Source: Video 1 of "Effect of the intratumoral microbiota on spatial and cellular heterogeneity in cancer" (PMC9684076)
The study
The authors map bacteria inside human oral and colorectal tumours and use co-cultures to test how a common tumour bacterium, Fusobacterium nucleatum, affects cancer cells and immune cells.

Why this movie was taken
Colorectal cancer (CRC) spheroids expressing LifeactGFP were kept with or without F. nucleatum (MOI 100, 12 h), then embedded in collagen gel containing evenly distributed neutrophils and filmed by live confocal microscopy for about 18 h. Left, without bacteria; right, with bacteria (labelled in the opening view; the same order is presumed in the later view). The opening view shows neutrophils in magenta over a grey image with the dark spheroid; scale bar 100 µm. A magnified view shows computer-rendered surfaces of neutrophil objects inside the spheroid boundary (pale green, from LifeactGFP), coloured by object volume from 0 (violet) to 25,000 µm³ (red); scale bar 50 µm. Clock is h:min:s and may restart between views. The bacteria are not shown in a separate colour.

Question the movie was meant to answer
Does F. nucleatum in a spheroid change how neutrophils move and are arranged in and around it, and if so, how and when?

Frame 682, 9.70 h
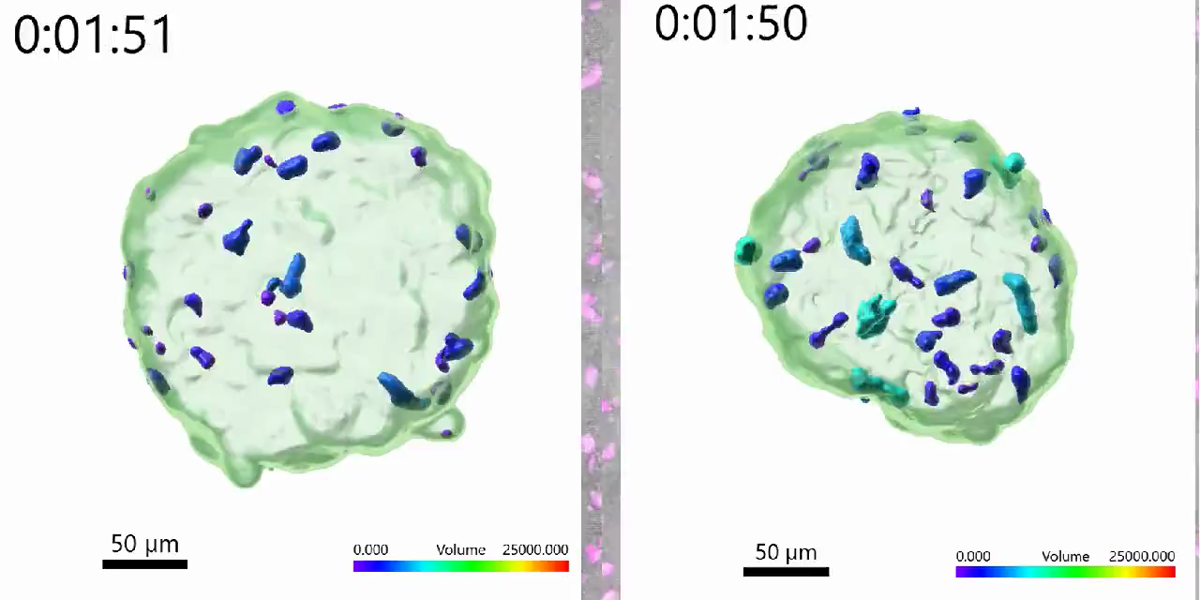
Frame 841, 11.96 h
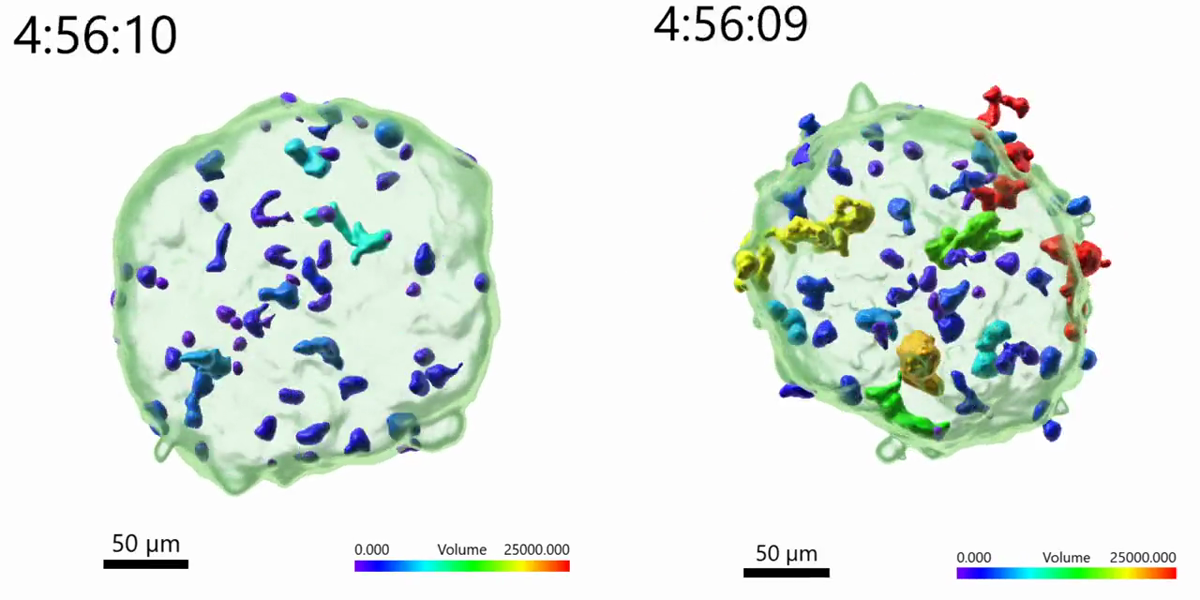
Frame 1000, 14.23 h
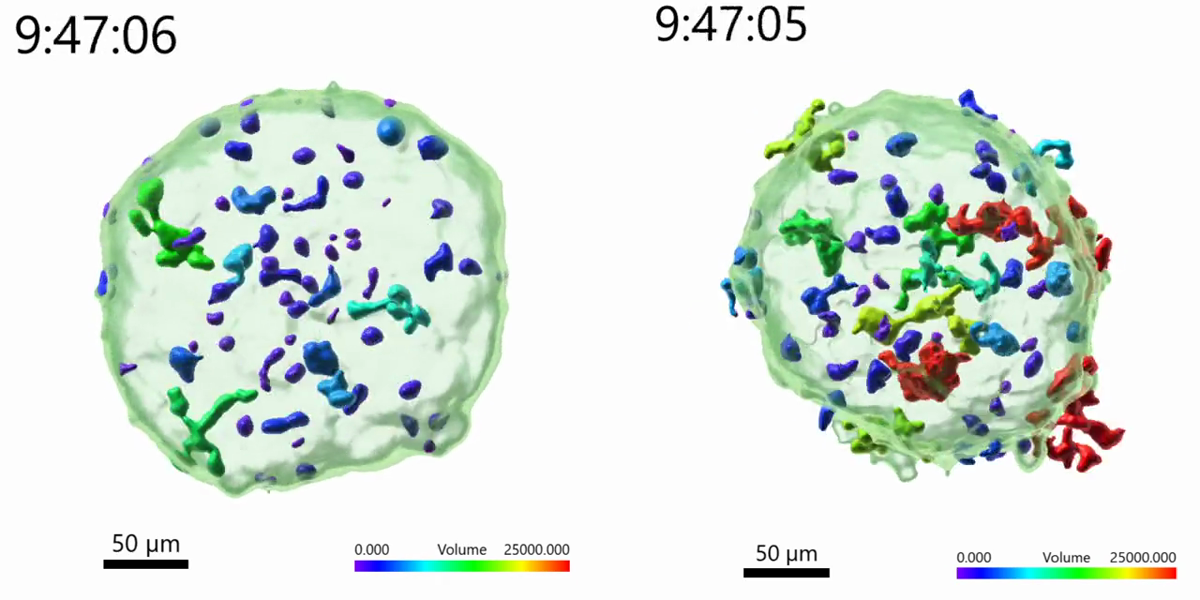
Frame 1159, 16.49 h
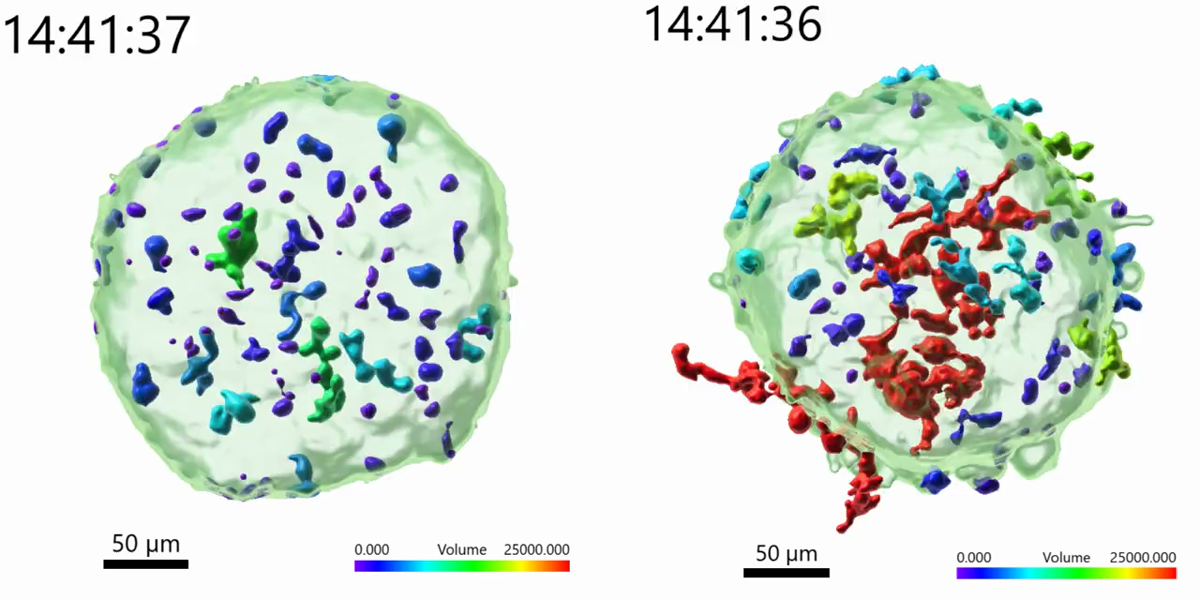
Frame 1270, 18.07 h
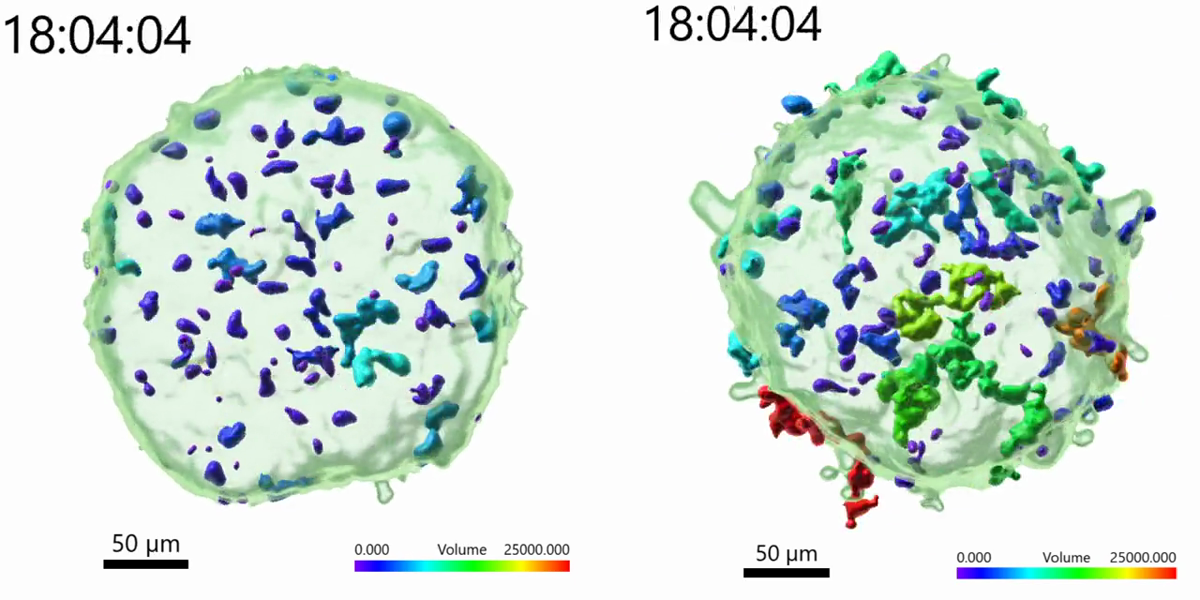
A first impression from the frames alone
The infected tumour's LifeactGFP protrusions keep fixed positions for hours, which argues against ordinary blebs. Seen: a thin straight spike stands at nearly the same place on the right flank at 11:22, 12:29, 14:41 and 15:51. A finger or loop recurs at the lower edge from 11:22 to about 14:41. A left-edge projection seen at 13:35 and 15:51 is broader at 16:57 and 18:04. The uninfected tumour shows only small loops late. Known: ordinary blebs form and retract within minutes. Inference: projections lasting hours fit stable actin-rich invasive protrusions or cells leaving the mass better than blebbing. Their mix of spikes and rounded lobes suggests more than one kind. Fixed sites could be where collagen fibres are gripped, or where bacteria or neutrophil proteases have opened the margin. Persistence is judged from sampled views, so repeated re-formation at one site is possible.

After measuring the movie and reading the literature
Tumour spikes last hours but come and go
Finger-like projections on one bacteria-infected tumour ball last from about one to several hours, longer than ordinary blebs, but they grow, shrink and re-form, and similar spikes appear on an uninfected human tumour ball without immune cells.

What cannot be tested comes first. These files contain no collagen image, death dye, myosin or actin perturbation, and Video 1 shows only a rendered green surface. The cause of the projections is therefore inference.

The first reader saw green projections recurring at fixed places on the infected tumour ball. Going through every available time point, about 5.5 minutes apart, upholds this as a single persistent structure at one of three sites. The lower finger is continuous from 9:47 to about 13.5 h, then shrinks at 15-19 µm/h to a loop. The right spike is two successive spikes on one lasting lobe: the first ends near 12.9 h, only the lobe is seen from 13.1 to 13.65 h, and a second grows from 13.7 h and is gone after about 16.2 h. The left edge mixes an intermittent thin spike, gone by about 14 h, with a separate knob that appears lower down later. The right description is extension and retraction over one to several hours, not static spikes.

That excludes minute-scale blebs as the main explanation. It does not prove actin-driven invasion, since stable blebs and lobopodia exist. Brightfield of the same run does not resolve the fingers, so rendering may contribute.

The other movies show GFP directly and lack added neutrophils. Tracks of at least one hour occur on the infected human spheroid (15 of 200), infected mouse (15 of 239), uninfected human (12 of 152) and barely on uninfected mouse (1 of 23). In the uninfected human spheroid one spike persists about three hours, dipping and re-extending. Video 1 has 12 of 204 against 0 of 14, but that is one pair with neutrophil-edge contamination. Long lifetime thus needs neither infection nor neutrophils in the human spheroids seen. Infection may still change frequency; these movies cannot settle that.

I tested whether vacated sites are re-used beyond chance. It was positive in one of five runs, the Video 1 set of short episodes (17 of 24, 9.6 expected), where neutrophils passing in front can split a protrusion artificially. It was not significant in Video 1's longer episodes or any of three raw-GFP spheroids.

The source paper reports single-cell detachment in infected spheroids and collective expansion in controls (Fig. 4, Extended Data Fig. 9) without protrusion lifetimes in passages found. Slow extend-and-retract protrusions that are then replaced are published for other spheroids in collagen (PMC10605924). Best judgement: ordinary invasive probing and early cell exit (about 75%), a further case of a known behaviour.

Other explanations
1. Surface-rendering artefact (about 12%). For: bright-rimmed loops look like a threshold surface; no matching finger in brightfield. Against: smooth growth and retraction over tens of samples; comparable spikes in fluorescence in Video 2.
2. Swollen or dying membrane, or stable blebs/lobopodia, for the rounded lobes such as the left knob (about 10% for the set). For: rounded shape; stable blebs exist (PMC6158345). Against: thin straight spikes do not fit. No death dye.
3. Ordinary minute-scale blebs (under 3%). Against: present in successive samples for over an hour; the one-site re-formation gap is tens of minutes.
4. Infection- or neutrophil-opened fixed holes. Not needed: 3 spheroids without added neutrophils, one uninfected, have tracks of at least 1.5 h. Not excluded locally.
5. Gripped collagen fibres: plausible, untested.

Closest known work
Nearest: PMC10605924 (opened, long section read): MDA-MB-231 and SCC9 spheroids in collagen make actin- and microtubule-dependent protrusions 30-100 µm long, extending and retracting at 21-25 µm/h, followed by new ones, pulling collagen through integrin alpha2beta1. Same: slow extend-retract-replace protrusions. Differs: cell lines, basement membrane added, no bacteria. Left as new: only a timing description in HCT116 with or without F. nucleatum, and possible site re-use.
PMC11053316 (opened, passages): finger-like protrusions from LS174T spheroids, similar phenotype in HCT116 with TGF-beta; calls HCT116 non-invasive.
PMC6158345 (opened, passages): review; stable blebs and lobopodia.
PMC9684076 (source, opened): single-cell detachment.
PMC3534040 (not opened, abstract only): microtubule-based protrusions after EMT in collagen.

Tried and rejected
Against my reading: the site re-use test is significant in 1 of 5 runs, and only in the data prone to occlusion splitting. My first gap estimate for the right spike was wrong and is corrected. Brightfield gave no confirmation. The bottom finger's growth, 5-9 µm/h, is below the published 21-25 µm/h.

Rejected measurements: radial kymograph durations of 8-16 h (neutrophil edges, base lobe, crop); windowed spike detectors, which missed visible spikes (right: 25 of 74 samples positive; left 6 of 30); first Video 2-3 timings (wrong interval, redone). About 38% of steps in Videos 2-3 are near-duplicates (67 of 174; 65 of 169), and the uninfected human GFP display is saturated, so counts between conditions are not a clean comparison. At a lower threshold with uncorrected time, the uninfected human spheroid scored about as many long tracks as the infected one, again against infection specificity.

